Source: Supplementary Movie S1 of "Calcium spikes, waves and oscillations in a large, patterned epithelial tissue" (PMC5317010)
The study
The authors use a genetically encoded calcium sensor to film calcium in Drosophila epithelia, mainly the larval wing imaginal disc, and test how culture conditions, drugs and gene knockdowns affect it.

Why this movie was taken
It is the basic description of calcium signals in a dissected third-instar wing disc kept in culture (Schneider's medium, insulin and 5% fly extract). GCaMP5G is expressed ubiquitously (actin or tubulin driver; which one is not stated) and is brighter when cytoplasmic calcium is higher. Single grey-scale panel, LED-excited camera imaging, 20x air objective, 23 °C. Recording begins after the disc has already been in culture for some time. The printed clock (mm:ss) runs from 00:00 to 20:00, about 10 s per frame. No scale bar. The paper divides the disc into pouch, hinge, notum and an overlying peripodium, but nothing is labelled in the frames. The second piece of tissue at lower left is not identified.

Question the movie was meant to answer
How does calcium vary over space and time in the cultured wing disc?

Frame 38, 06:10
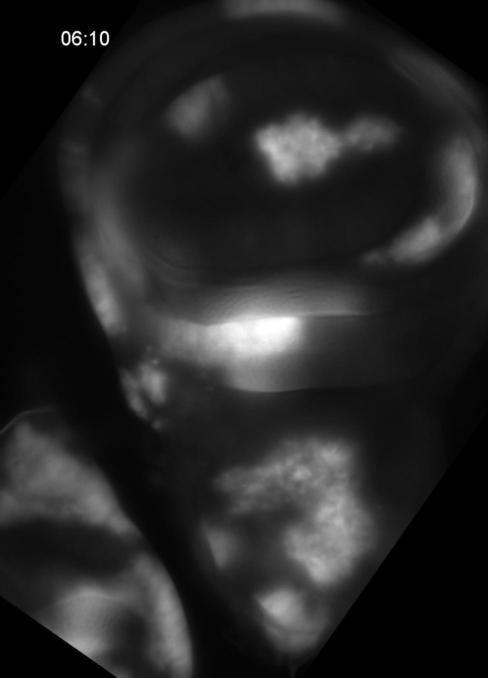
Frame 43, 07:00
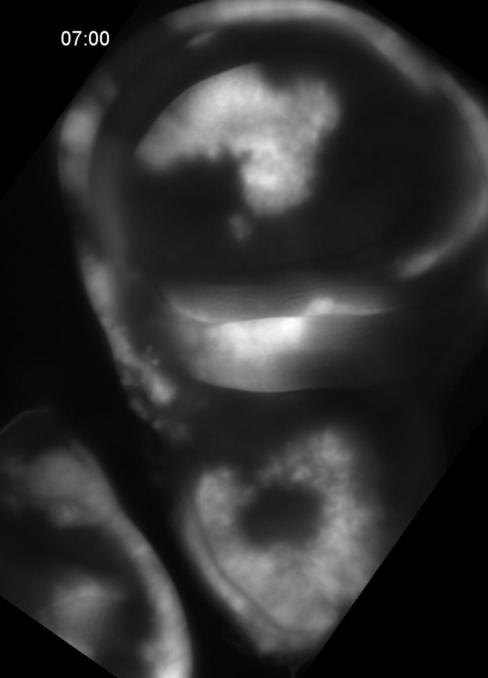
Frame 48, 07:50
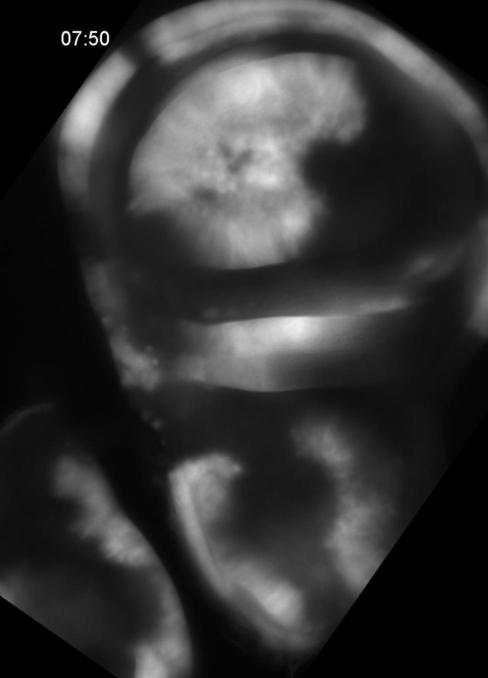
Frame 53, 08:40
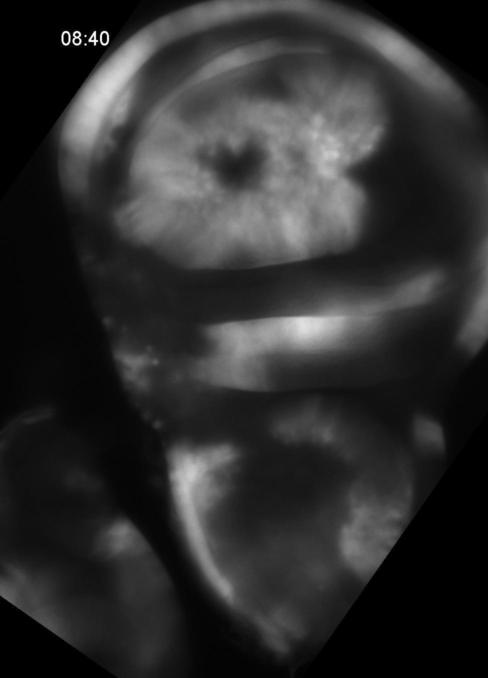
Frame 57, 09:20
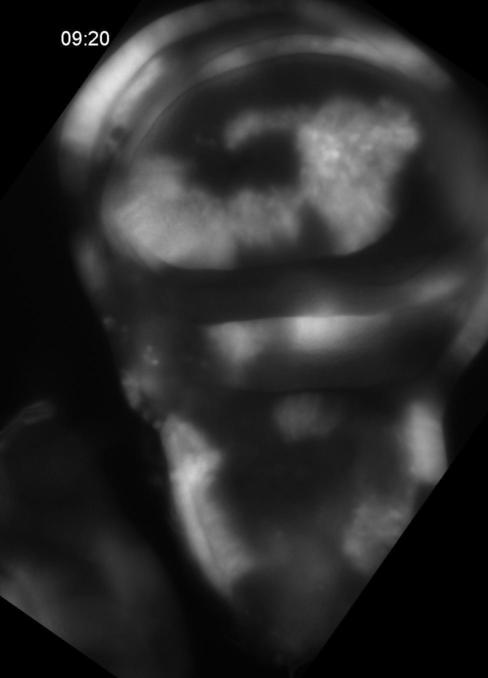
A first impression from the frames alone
The pacemaker's patch repeatedly pauses at the same line through mid-pouch, a possible dorsal-ventral boundary. Seen: in rounds 2, 3 and 4 the patch spreading from the recurrent margin focus has a nearly straight inner edge from one pouch end to the centre (06:50-07:20, 12:30-13:00, 17:40-18:10), and the edge lies in nearly the same place each time. It stays there while other parts of the front advance. The cells just across it, toward the hinge, fire late: a quiet island in round 1 (01:40-01:50), a wedge in round 2 (07:00-07:40) and a gap in round 3 (13:40). Established: the dorsal-ventral boundary runs through mid-pouch roughly along this axis. Inference: coupling or excitability drops there, so waves cross late or go round, as the margin arm does at 18:50. A shallow bend in the tissue or a refractory zone could look similar.

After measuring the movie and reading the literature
Calcium waves sometimes falter in mid fly-wing pouch
In one cultured fly wing disc, calcium waves stalled at nearly the same short stretch of the mid-pouch in two of three rounds, but waves passed freely beside it and no marker shows whether this is the line between the wing's two surfaces.

The deciding test, calcium imaged with a boundary marker, cannot be run on these movies. What follows therefore concerns a place, not a proven boundary.

The wing pouch is divided by a line between the future upper and lower wing surfaces. The first reader saw a patch from a recurrent focus pause at a mid-pouch line in three rounds and suggested that boundary. The pause is clear in 2 of 3 rounds. In round 3 the front at x=210 moves about 10 px in 6 frames; in round 4 it reaches y about 167-171 and withdraws; in round 2 it slows only briefly. The line is shorter than described: about 60 px of a 290 px pouch, with the left end freely crossed. Just across it lies a patch that fired late in 3 of 3 rounds and stayed active only briefly. Three thresholds agree and it becomes bright, so weak sensor alone does not explain it.

A zone still recovering from the last wave is the obvious rival, but those cells had rested longer than the ones already invaded. Meeting fronts do not explain round 4, where no opposing front was present. Round 4 was nevertheless not a lasting block: the paper's Fig. 3C appears to show the same wave, and its last still has the lower pouch active. That figure also puts the movie's clock in doubt by about twofold, so I count frames.

A second disc, Movie S8, gives mixed support. Correlation across its midline falls to 0.53-0.57, near the 0.49 found at the hinge fold, a known barrier. But counting episodes narrows this. In rows y=270-300 the halves fire apart in 3 of 4 dorsal episodes; in rows y=330-360 waves cross in 4 of 4, with marked slowing in one of the two where I measured it. Low signal beside a dim patch may add to the dip. Three other movies could not test the idea and S10 was only sampled.

I conclude that S1 has a local zone of poor conduction or low excitability (about 0.5). That it is the dorsal-ventral boundary is a guess that the data do not exclude (about 0.25). Cause and mechanism are untested, and the claim covers one disc, with partial likeness in a second.

The source paper shows the edge in Fig. 1D and Fig. 3C without remark. The nearest other paper opened reports a wave stopping at an innexin-mutant clone. What remains new is a natural, short, leaky mid-pouch stall; a 1982 paper on gap-junction compartments in this tissue, seen only as a title, could remove even that.

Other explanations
1. Refractory tail of the previous wave, 0.12 as sole cause. For: the lower pouch fires last each round. Against: cells across the line rested longer, not less (before round 2, x=210: 21.5 frames at y=160, 26.3 at y=180; before round 3, x=190: about 21 and 26). Recovery time is smooth where round 4 stops, and those cells then stayed silent at least 30 frames. Intrinsically slow recovery of those cells is not excluded and would be a form of the main explanation.
2. Collision geometry, 0.13. For: late islands lie where fronts meet and foci recur. Against: rounds 3 and 4 stall before an opposing front touches; in round 3 a separate lower patch is already present by frame 76, so this is clean only for round 4.
3. Tissue bend, overlying material or variegated sensor, 0.12. For: the supplement warns of stable low-expression patches, and a static dark mark lies at the pouch centre. Against: the late patch becomes bright and thresholds agree. No depth data; a bend that slows conduction is untested.
4. Chance likeness of a few fronts, 0.13: only 2 clear stalls in one disc.

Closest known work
PMC5317010 (source, opened): fixed wave barriers at hinge folds and at the pouch edge before folds form. Same kind of fixed barrier; left over here is a short mid-pouch stall.
PMC4980486 (Restrepo and Basler 2016, opened, passages): nearest other opened paper. A wave stops at the border of an Inx2-mutant clone. Differs: barrier made genetically; no natural mid-pouch barrier in the passages read.
PMC8601605 (opened, passages): initiator and standby cells; excitability and gap-junction permeability set wave spread, so local patches of poor spread are expected. No D/V line in passages read.
PMC346389 (Weir and Lo 1982, not opened, title only): gap junctional communication compartments in the wing disk; may already cover such a border.
PMC6382932 (Brodskiy 2019, not opened, cited): may hold a spatial map.

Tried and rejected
A continuous barrier from pouch end to centre: rejected, left end passes freely. Lasting block in round 4: rejected as a reading, since Fig. 3C t3 shows the lower pouch active afterwards. A full-length barrier in S8: rejected, 4 of 4 episodes cross in rows 330-360. Refractoriness as sole cause: rest times run the wrong way. Right-hand notch at 02:10-02:50 and 07:50-08:30 as independent evidence: rejected, that tissue had been active just before. Drift, repeated frames, saturation and threshold choice. Maps of S3, S4 and S7b gave no interpretable line.

